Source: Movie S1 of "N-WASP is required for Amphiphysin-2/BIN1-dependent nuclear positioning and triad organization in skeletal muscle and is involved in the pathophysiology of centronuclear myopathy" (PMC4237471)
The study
The authors grow primary myoblasts from newborn (P5) mice into muscle fibres in a dish, and study how nuclei and the membrane structures used for contraction become arranged in them, with relevance to centronuclear myopathy.

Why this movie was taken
It is part of the basic description of the culture system, with no knockdown or drug. Myoblasts carrying histone 2B-GFP were differentiated into myotubes, treated with agrin and covered with a layer of matrigel. Single panel: phase contrast (grey) shows the cells, and epifluorescence (green) shows H2B-GFP in nuclei. Mononucleated cells can also be present in the culture. Imaged with a 20x objective at 37°C. The printed clock runs from "01 days 24 hours" (probably the start of day 1, as the paper says recording begins on day 1 after agrin) to "10 days 05 hours". Frame interval is not stated; about half the frames are repeats. No scale bar is visible.

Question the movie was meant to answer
How do the myotubes, and the nuclei inside them, change in shape, position and movement over this period?

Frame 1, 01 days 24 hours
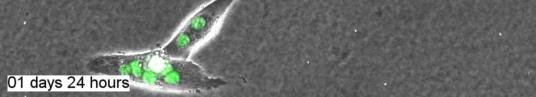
Primary mouse myoblasts build muscle fibres by leaving the cell cycle and fusing, so each myotube is a syncytium whose nuclei share one cytoplasm. Histone H2B-GFP sits in the chromatin and marks every labelled nucleus, while phase contrast outlines the cells. Other work shows that microtubules with kinesin and dynein first draw nuclei together and then spread them along the tube, and that nuclei move to the periphery later, as myofibrils and triads mature. Agrin, the nerve-derived signal that clusters acetylcholine receptors, and the matrigel cover are there to help fibres mature over many days. The movie asks how shape and nuclear position change when nothing is perturbed.

The culture is at an early stage. A short, broad, tapered cell holds roughly five H2B-GFP nuclei crowded in its middle, so fusion has probably already happened but the nuclei have not spread out. A narrower arm holding two more nuclei, one behind the other, meets this body at an angle. It could be a branch of the same myotube or a neighbour touching or fusing with it; the image does not settle which. A highly refractile, rounded body over the cluster is probably a rounded or dying cell, and may hide another nucleus. The substrate beside them is empty, leaving room to elongate.

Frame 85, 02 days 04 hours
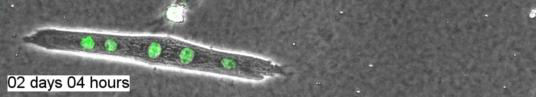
The myotube has elongated and spread its nuclei, the step that gives each one its own stretch of cytoplasm to supply. Over about 28 hours the cell roughly doubles in length as its tapered tips advance both ways, mostly by 18 hours; afterwards the tips extend and retract with little net gain. The crowded nuclei first split into groups of three and two, then line up in single file. Because they come to occupy a larger fraction of the tube, passive stretching alone does not explain the spacing; microtubule motors probably push or pull them apart. Two nuclei remain close, and all still lie near the midline.

Lengthwise texture appears in the cytoplasm, probably aligned cytoskeleton, early myofibrils or organelles; no cross-striations are visible.

The arm thins and withdraws while the tube keeps five nuclei, so it was more likely a neighbour than a lasting branch. The rounded body is left outside, consistent with a separate cell.

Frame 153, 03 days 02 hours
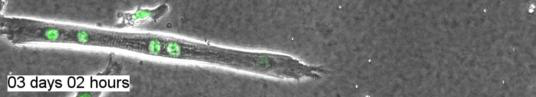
The myotube keeps lengthening while its nuclei move independently, which argues against nuclei simply being carried by stretching. After little net change until about 12 hours, the two nuclei nearest the advancing tip at one end travel toward it. Between 18 and 22 hours the middle two instead draw together, and the nucleus at the other end later shifts outward about as far as its tip. The array widens by roughly half, more than the visible lengthening, though one tip now reaches the edge of view. Opposing microtubule-motor forces could explain both separation and pairing. All five remain near the midline.

Faint cross-banding appears near the middle nuclei by about 22 hours, consistent with myofibrils assembling into sarcomeres; contraction cannot be judged from it.

A labelled cell touches the tube at 18 hours and is gone by 22, and others later lie alongside, but the count stays at five, giving no sign of fusion. The outward-moving nucleus dims, perhaps by leaving focus.

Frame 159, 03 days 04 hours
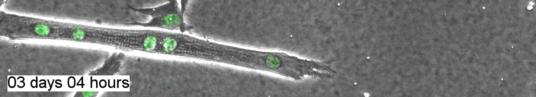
The myotube is assembling its contractile apparatus: the faint banding noted earlier is now regular cross-striation between the second nucleus and the middle pair, extending past the pair toward the free tip. It persists at 3 and 4 hours, so neighbouring myofibrils have probably brought their sarcomeres into register. That is the structure contraction needs, though no contraction can be seen.

The outer nuclei meanwhile keep moving apart. The array widens by about a tenth in two hours, mainly because the nucleus nearest the free tip travels outward as that tip makes a small gain, and the nucleus at the opposite end leaves its neighbour. The middle pair keeps its spacing, so the pull or push is uneven along the tube, fitting local motor forces. All five remain near the midline. The dimmed nucleus brightens again, supporting a focus change rather than loss of H2B-GFP.

The rounded labelled cell beside the tube gives way to a flattened one, perhaps the same cell respreading; its nucleus stays outside, with no sign of fusion.

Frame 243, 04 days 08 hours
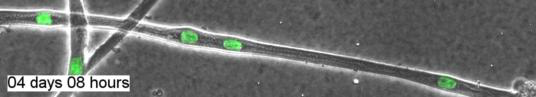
The myotube is becoming a long, slender fibre, and its nuclei spread further in bursts. The free tip advances throughout, surging between about 18 and 23 hours while the shaft narrows. The leading nucleus lags during that surge, then makes its fastest run over the next five hours. A nucleus that follows the tip with a delay suggests transport along microtubules, in addition to any carriage by elongation.

The middle pair stays together until 18 hours, separates by 23, and partly closes again by the end; this reversal fits opposing motor forces better than simple stretching. The visible nuclei become more oval, probably compressed in the thinner tube, but still show no clear move to the periphery. Only four remain in view, most likely because the fifth left past the opposite edge.

Two narrow cells cross the tube, and their nuclei pass to the far side, so contact here does not lead to fusion. The tip reaches another cell at the edge; whether they fuse is unclear.

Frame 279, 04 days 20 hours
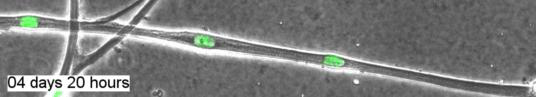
The myotube moves individual nuclei along an almost unchanging shaft, the clearest sign so far that they are transported rather than carried by elongation. The leading nucleus travels toward the tip, fastest from 12 to 14 hours, and is out of view by 16 hours, so the drop to three visible nuclei is most likely an exit, not a loss.

The middle pair holds together until 14 hours, then breaks apart: one nucleus runs toward the tip, fastest between 16 and 18 hours, while its partner barely moves. Their spacing roughly triples. Such a start-and-run, with a stationary neighbour, fits motors switching balance locally, probably kinesin and dynein on microtubules. The travelling nucleus slightly bulges one border by 20 hours, but this view cannot show whether it is peripheral.

The two crossing cells become bridged by a thin web of cytoplasm near their meeting point, perhaps adhesion or early fusion. Another slender process separates from the myotube's side; whether it is a branch or a neighbour is unclear.

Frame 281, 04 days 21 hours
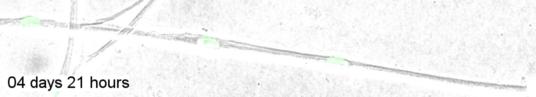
The myotube holds its new nuclear arrangement over this hour. The nucleus that ran toward the tip now keeps an almost constant distance from its former partner, and the third visible nucleus stays in its stretch of the fibre. Any movement toward the tip is only a fraction of a nuclear length, too small to call a new run. This supports transport in bursts with pauses: the motors have probably returned to balance, or the nucleus is temporarily anchored by the cytoskeleton.

The shaft and the crossing cells keep their courses, with no sign of retraction or detachment. The pale nuclei and cell bodies come from an overexposed frame, so they do not show loss of H2B-GFP or cell death; the same washout hides the cross-striations, the cytoplasmic web and the contact at the tip, so this frame cannot tell us whether those changed.

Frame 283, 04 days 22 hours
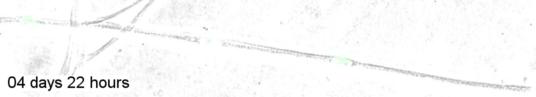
The myotube keeps its nuclear arrangement for a second hour, so the pause after the long run is holding. The nucleus that ran toward the tip has moved at most about a quarter of its own length further that way, and its distance from its former partner is essentially unchanged. The nucleus beyond the crossing cells also stays in place. At 16 to 18 hours the running nucleus covered far more ground, so the motors have probably come close to balance, or the cytoskeleton is holding the nucleus; the frames cannot separate these.

The former partner now shows only as a pale gap in the shaft with almost no H2B-GFP signal, but overexposure has deepened, so this is not evidence that the nucleus was lost or the fibre broke. The shaft and both crossing cells keep their courses, with no visible retraction. Striations and possible fusion contacts remain unreadable.

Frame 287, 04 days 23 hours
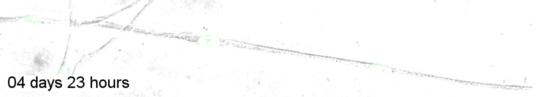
The myotube ends the pause and sends its travelling nucleus toward the tip again. The nucleus advances roughly two of its own lengths within the hour, slowly at first and then faster, and its distance from the former partner grows by about a quarter. The partner and the nucleus beyond the crossing cells stay in place, and the shaft keeps its course, so elongation or sliding of the whole fibre cannot explain the move. A local shift in motor balance, or release from a temporary anchor, probably restarted it. A small dark structure just ahead moves with it, perhaps the nuclear edge or organelles carried alongside.

The nucleus briefly bulges one border on the way, then shows only as a faint streak near that border; with this overexposure, that is not proof of a peripheral position. The former partner's H2B-GFP is faintly visible again, supporting the view that it was never lost.

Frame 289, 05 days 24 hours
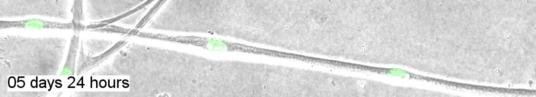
The myotube keeps both middle nuclei moving toward the tip, but the second run is already slowing. Assuming "24 hours" marks the start of day 5, so about one hour has passed, the travelling nucleus gains roughly its own length at most, less than in the hour before. Its former partner, so far the stationary one, shifts perhaps half a nuclear length the same way, so their spacing barely grows. The nucleus beyond the crossing cells hardly moves, which argues against the whole fibre sliding. A small local stretch, or motors pulling on both nuclei, could explain this, though the washed-out previous frame makes the distances approximate.

The frame is still overexposed, but less so, and the H2B-GFP of all three nuclei and a continuous shaft can be made out again, confirming that neither was lost. Both middle nuclei slightly bulge the same border; with the opposite border washed out, this only hints at an off-centre position. Beside the fibre, a crossing cell keeps a flattened web toward its neighbour; a visible gap still separates much of their length, giving no evidence of fusion.

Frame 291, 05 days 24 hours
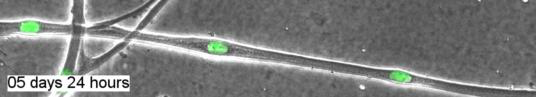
The myotube holds its three visible nuclei almost still. The clock has not advanced, so this is under an hour and says little about whether the second run has ended. The spacing between the travelling nucleus and its former partner is unchanged within measurement error. The nucleus beyond the crossing cells sits perhaps a fifth of its length farther from them, too small to call transport.

With normal contrast back, the fibre can be seen to widen on both sides of each middle nucleus, and both nuclei lie near the midline. This weakens the hint from the overexposed frame that they were off-centre: the shaft is probably just so slender that a nucleus fills and distends it. Darker patches within the H2B-GFP signal probably reflect uneven chromatin or nucleoli. Lengthwise texture runs through the shaft, consistent with aligned myofibrils, but cross-striations cannot be resolved. The web between the crossing cells persists, without evidence of fusion.

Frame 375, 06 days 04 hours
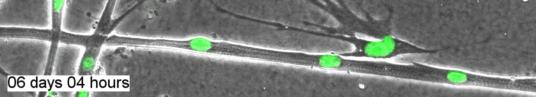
The myotube moves its nuclei in both directions along a shaft that keeps its course, so transport here is reversible. The nucleus that ran toward the tip earlier first backtracks about three of its own lengths by 14 hours while its former partner barely moves, then reverses, runs fastest between 18 and 22 hours, and by 4 hours has passed its starting point. The partner holds until about 19 hours, then follows, fastest at the end. Such staggered reversals fit a shifting kinesin-dynein balance on microtubules; stretching or sliding of the whole fibre would not produce them. A fourth nucleus re-enters from the tip side at about 7 hours, comes farthest in by 13, and is back at the edge by 18, supporting the earlier exit.

The nucleus from beyond the crossing cells also runs tipward. It starts at about 14 hours, passes both crossing cells between 15 and 18, and slows near its neighbour by 22, leaving its old stretch of fibre empty. It overlaps a labelled nucleus of a crossing cell at 16 to 17 hours, but that nucleus then moves off along its own cell, so the newcomer is a transported fibre nucleus and fusion is not needed to explain it.

A branched, labelled cell crawls alongside from the tip end; a bright border still separates it from the fibre.

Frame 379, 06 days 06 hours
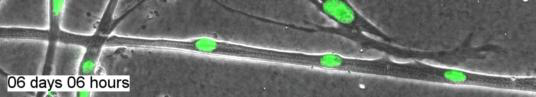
The myotube's nuclei are in a quiet phase, while the migratory cell beside it turns back. The nucleus nearest the crossing cells drifts steadily toward the tip, but only by about a quarter of its length in two hours. The other two edge that way, then return to about where they began or slightly behind. These small opposing shifts suggest nearly balanced motor forces or elastic tethering by the cytoskeleton, rather than a new run.

The branched cell provides further evidence against fusion. Its nucleus, bent against the fibre's flank, withdraws into another arm by 5 hours, then moves more slowly, and regains a smooth oval outline. The bend was therefore probably mechanical, from squeezing or pulling within the moving cell. A gap opens where its body lay, and by 6 hours a forked process reaches along the fibre toward the tip. It still seems to touch the fibre's scalloped border in places, so contact may persist, but no nucleus has entered.

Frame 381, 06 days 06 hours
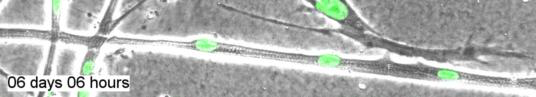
The myotube draws its leading nucleus back from the tip while the other two stay nearly in place. The clock has not advanced, so less than an hour has passed, yet this nucleus moves about a third of its own length toward its former partner. The partner shifts only slightly the same way and the nucleus nearest the crossing cells stays put, so sliding of the whole fibre does not explain it. A small local swing in motor balance, or elastic recoil of the cytoskeleton, could; it is too short to call a new run.

Fine periodic banding now shows along much of the shaft, consistent with sarcomeres in register. Sharper contrast or focus probably reveals it, so it need not be newly assembled.

The branched cell remodels faster: its nucleus withdraws a little farther from the fibre, while its fork gives way to a straighter process extending alongside toward the tip. The scalloped contact persists, without nuclear entry.

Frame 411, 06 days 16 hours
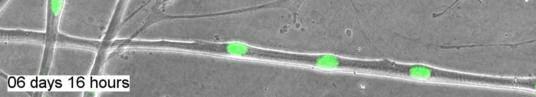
The myotube draws its outer two visible nuclei toward the stationary middle one, partly undoing their spread. The leading nucleus continues the retreat that seemed too small to call a run: it backs up about one nuclear length by 10 hours, edges forward about half a length by 11, then retreats again until 14. The nucleus nearest the crossing cells waits until 8 hours, runs about one and a half lengths toward the tip by 12 to 13, and stops. A border notch between the middle and leading nuclei barely shifts, so fibre shortening does not explain this. Opposing motor forces on microtubules probably do. Both gaps shrink by about a quarter yet end nearly equal, suggesting, without proving, spacing regulation between neighbours.

A fourth nucleus enters from the tip side at about 8 hours and has left view again by 12. The nuclei slightly bulge one border, but their depth is unknown.

The branched cell withdraws its nucleus from view by 12 hours and thins its processes. The scalloped border smooths except for the notch, showing that this contact did not end in fusion.

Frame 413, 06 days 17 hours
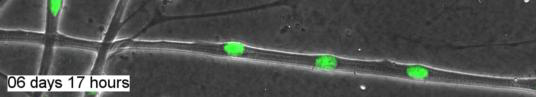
The myotube holds its nearly even nuclear spacing for this hour, so the convergence seen earlier has given way to a pause. All three nuclei shift slightly away from the tip, by only about a tenth to a fifth of a nuclear length, and the two gaps between them stay almost equal. The border notch and the junction with the crossing cell stay put, so the whole fibre has not visibly slid. A small shared displacement could reflect elastic coupling through the cytoskeleton or flow of the cytoplasm, but it is close to measurement error. Balanced motor forces or anchoring probably hold the nuclei; one quiet hour cannot show that the spacing is actively regulated.

The middle nucleus shows a patchier H2B-GFP signal, which may be chromatin texture or a focus change, not loss of label. At the junction, lengthwise lines run inside the crossing cell, hinting at aligned cytoskeleton there too. The cells remain in contact, with no nucleus passing between them.

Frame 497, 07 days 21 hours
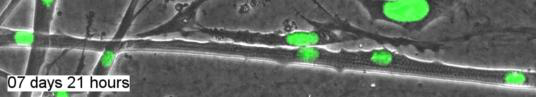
The myotube sends one nucleus on a long run away from the tip while the others move far less, strong evidence for transport along the fibre. The nucleus nearest the crossing cells backs up about four of its own lengths by 22 hours, then passes both crossing cells within the next few hours and stays beyond them, with no other labelled nucleus close enough in the fibre to confuse it with. The shaft keeps its course, so a shift in kinesin-dynein balance on microtubules is likelier than sliding. This returns it to where it came from on day 5.

The other two middle nuclei drift the same way but only by about one and a half lengths: the nearer one turns forward again after 12 hours while its partner keeps drifting back, so they converge. A tip-side nucleus re-enters and oscillates without lasting gain, and the even spacing is lost, so it was not a fixed arrangement.

The shaft thickens and its cross-striations spread, consistent with myofibril growth. Labelled mononucleated cells crawl along both flanks; one ends pressed beside a fibre nucleus, yet a bright border separates them, giving no evidence of fusion. The very large nucleus nearby probably belongs to a flat, possibly polyploid cell.

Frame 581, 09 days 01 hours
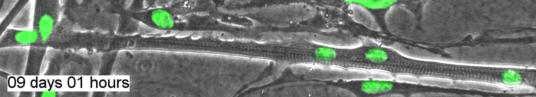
The myotube keeps most nuclei nearly in place while one shuttles between regions, so mobility is selective even in a mature-looking fibre. From about 22 hours the nucleus beyond the crossing cells runs more than five of its own lengths toward the tip in some four hours, passing both. It lingers there until about 11 hours, then returns more slowly, pausing between the crossing cells, to roughly where it began, so its earlier stop was no permanent anchoring. The middle nuclei creep together, closing their gap by about a third, while the leading one only wavers. A changing kinesin-dynein balance probably drives the shuttle; anchoring or dense myofibrils may restrain the others.

Cross-striations sharpen along the shaft, consistent with maturing sarcomeres. The middle nuclei sit toward one border with striated cytoplasm beside them, suggesting peripheral placement, though depth is unknown.

The mononucleated cells beside the fibre are still proliferating. One divides against its flank at about 1 hour on day 8, its nucleus giving way within 40 minutes to two small, compact daughters on either side of a cleft; another divides on the opposite flank at about 16 hours. The daughters crawl apart along the fibre. Muscle cells normally leave the cell cycle before fusing (PMC13648157), which may be why contact with these cells brings no visible fusion; their type is unknown. They crowd the junction at 20 hours, but four fibre nuclei remain in view.

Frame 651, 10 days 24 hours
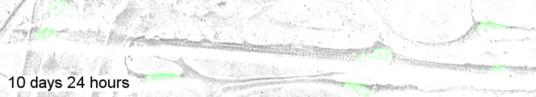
The myotube draws its two middle nuclei together, bringing the convergence noted earlier to contact. Only one does most of the travelling: it creeps about one and a half of its own lengths toward the tip by 20 hours, fastest between 13 and 17, while its partner barely shifts. The notch beside them stays put, so shortening of the shaft is not the cause; motors linking neighbouring nuclei through shared microtubules could be. Both become rounder. By 22 hours they lie obliquely, the partner under the notch and the arriving nucleus toward the opposite border, so they do not share one peripheral position; their depth remains unknown.

The other nuclei oscillate. The leading one slides out of view at about 9 to 10 hours and a nucleus is back from the tip side by 15 to 16, most likely the same one. The one near the crossing cells moves forward by 5 hours, retreats beyond them by 8, then advances again at the end; a crossing cell's nucleus overlaps it until 4 hours, then parts from it.

Cross-striations persist along the shaft. Mononucleated cells keep passing, and one presses against the border by 20 hours, without visible fusion. Overexposure makes the final pair look merged and pale; this is not nuclear fusion or label loss.

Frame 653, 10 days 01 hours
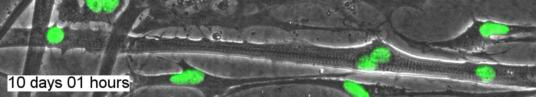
The myotube keeps its middle nuclei pressed together, and normal contrast now resolves them as two separate H2B-GFP outlines, touching or overlapping slightly, which confirms association rather than nuclear fusion. They stay beside the border notch, so the pairing persists over about an hour, perhaps held by shared microtubules. They still lie obliquely across the fibre, one toward the notch and the other toward the opposite side.

The leading nucleus backs up toward the pair by about two-thirds of its length, continuing its oscillation, while the notch holds still, so local transport is likelier than shortening. The nucleus between the crossing cells edges toward the tip and looks rounder, perhaps from altered squeezing or orientation.

Cross-striations flank the pair, so sarcomere organisation persists around it. A mononucleated cell beside the fibre carries its nucleus tipward by nearly one length, without visible fusion.

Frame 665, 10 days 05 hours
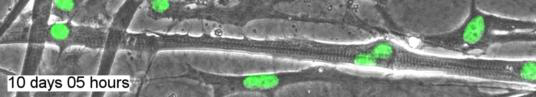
The myotube ends the recording still transporting one nucleus while its neighbours stay put, so striated cytoplasm does not prevent nuclear movement. The leading nucleus first backs up about a quarter of its length, then reverses and runs roughly two and a half lengths toward the tip, fastest around 2 to 3 hours and slowing as it reaches the edge of view. It passes a refractile granule in the shaft that keeps its place, as does the border notch, strong evidence against sliding or stretching. A shift in kinesin-dynein balance on microtubules probably drives it.

The middle pair remains associated. Striations show across its lower nucleus at about 4 hours, so myofibrils probably lie above or below it; its exact depth is unknown. The nucleus between the crossing cells only wavers.

Alongside, one mononucleated cell carries its nucleus tipward by about two lengths, while another swings its nucleus back from the tip after 4 hours; neither fuses. A refractile, unlabelled body appears near the notch, perhaps a retracted process or cell remnant.

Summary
A myotube is a syncytium: its nuclei share one cytoplasm, and in other work microtubules with kinesin and dynein centre and spread them (PMC9917663). Here a short cell with about five crowded H2B-GFP nuclei at the start roughly doubles in length by day 2, 04 h and lines its nuclei up in single file. Cross-striations become regular by day 3, 04 h, evidence that sarcomeres are coming into register. By day 4, 20 h the cell is a long, slender fibre with widely spaced nuclei. From then on single nuclei run, pause and reverse while neighbours and fixed features of the shaft stay put, so transport, probably by shifting motor forces, is likelier than stretching. Spacing becomes nearly even by day 6, 17 h, then is lost. One nucleus shuttles past the crossing cells and back twice between days 5 and 9. Meanwhile the shaft thickens and its striations sharpen. Mononucleated cells crawl along it, and two divide on day 8. Two middle nuclei pair by day 10, and the leading one is still running at day 10, 05 h. No nucleus is clearly seen entering by fusion.

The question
The movie answers this partly. Shape is clear: a short, tapered cell (day 1) becomes a slender fibre (day 4, 20 h), then a thicker, striated one (day 10, 05 h). Position along the fibre is fairly clear: crowded nuclei spread, become nearly even (day 6, 17 h), then partly regroup (day 10). Movement is shown directly by runs on day 4, 12–20 h, reversals on days 5–6, the shuttle on days 5–9 and the final run on day 10. Movement to the periphery remains unresolved, because phase contrast cannot give nuclear depth; the final pair lies obliquely, one nucleus toward each border. Nuclei leaving view, overexposed frames and labelled neighbours weaken some identities. This is one fibre, and no motor was tested.

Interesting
First, two middle nuclei converge over days 7–10 and stay paired beside a border notch, undoing earlier spacing. Shared microtubules or a local anchor, perhaps an agrin-induced receptor cluster, could hold them. The pairing is clear; its cause is a guess. Label acetylcholine receptors with bungarotoxin, image microtubules, and cut them between the nuclei by laser.

Second, mobility is selective: one nucleus repeatedly runs several lengths while others barely move, even among striated myofibrils. Nuclei may differ in motor recruitment or anchoring. I am confident of the uneven movement, and fairly confident that the shuttle is one nucleus, since it can be followed through each crossing despite brief overlaps with crossing-cell nuclei. Photoconvert single nuclei, and compare nesprin and kinesin on moving and still ones.

Third, mononucleated cells press against the mature fibre for hours without visible fusion, and at least two divide beside it (day 8, 01 h and 16 h). Cells still cycling have not made the cell-cycle exit that normally precedes muscle fusion; they may be non-myogenic cells or undifferentiated myoblasts, or the fibre may have become less receptive. The divisions are clear; the cell type is unknown, and unlabelled cells could be missed. Stain for Pax7, MyoD and fibroblast markers, add EdU to mark cycling cells, and add differently labelled myoblasts at early and late stages.

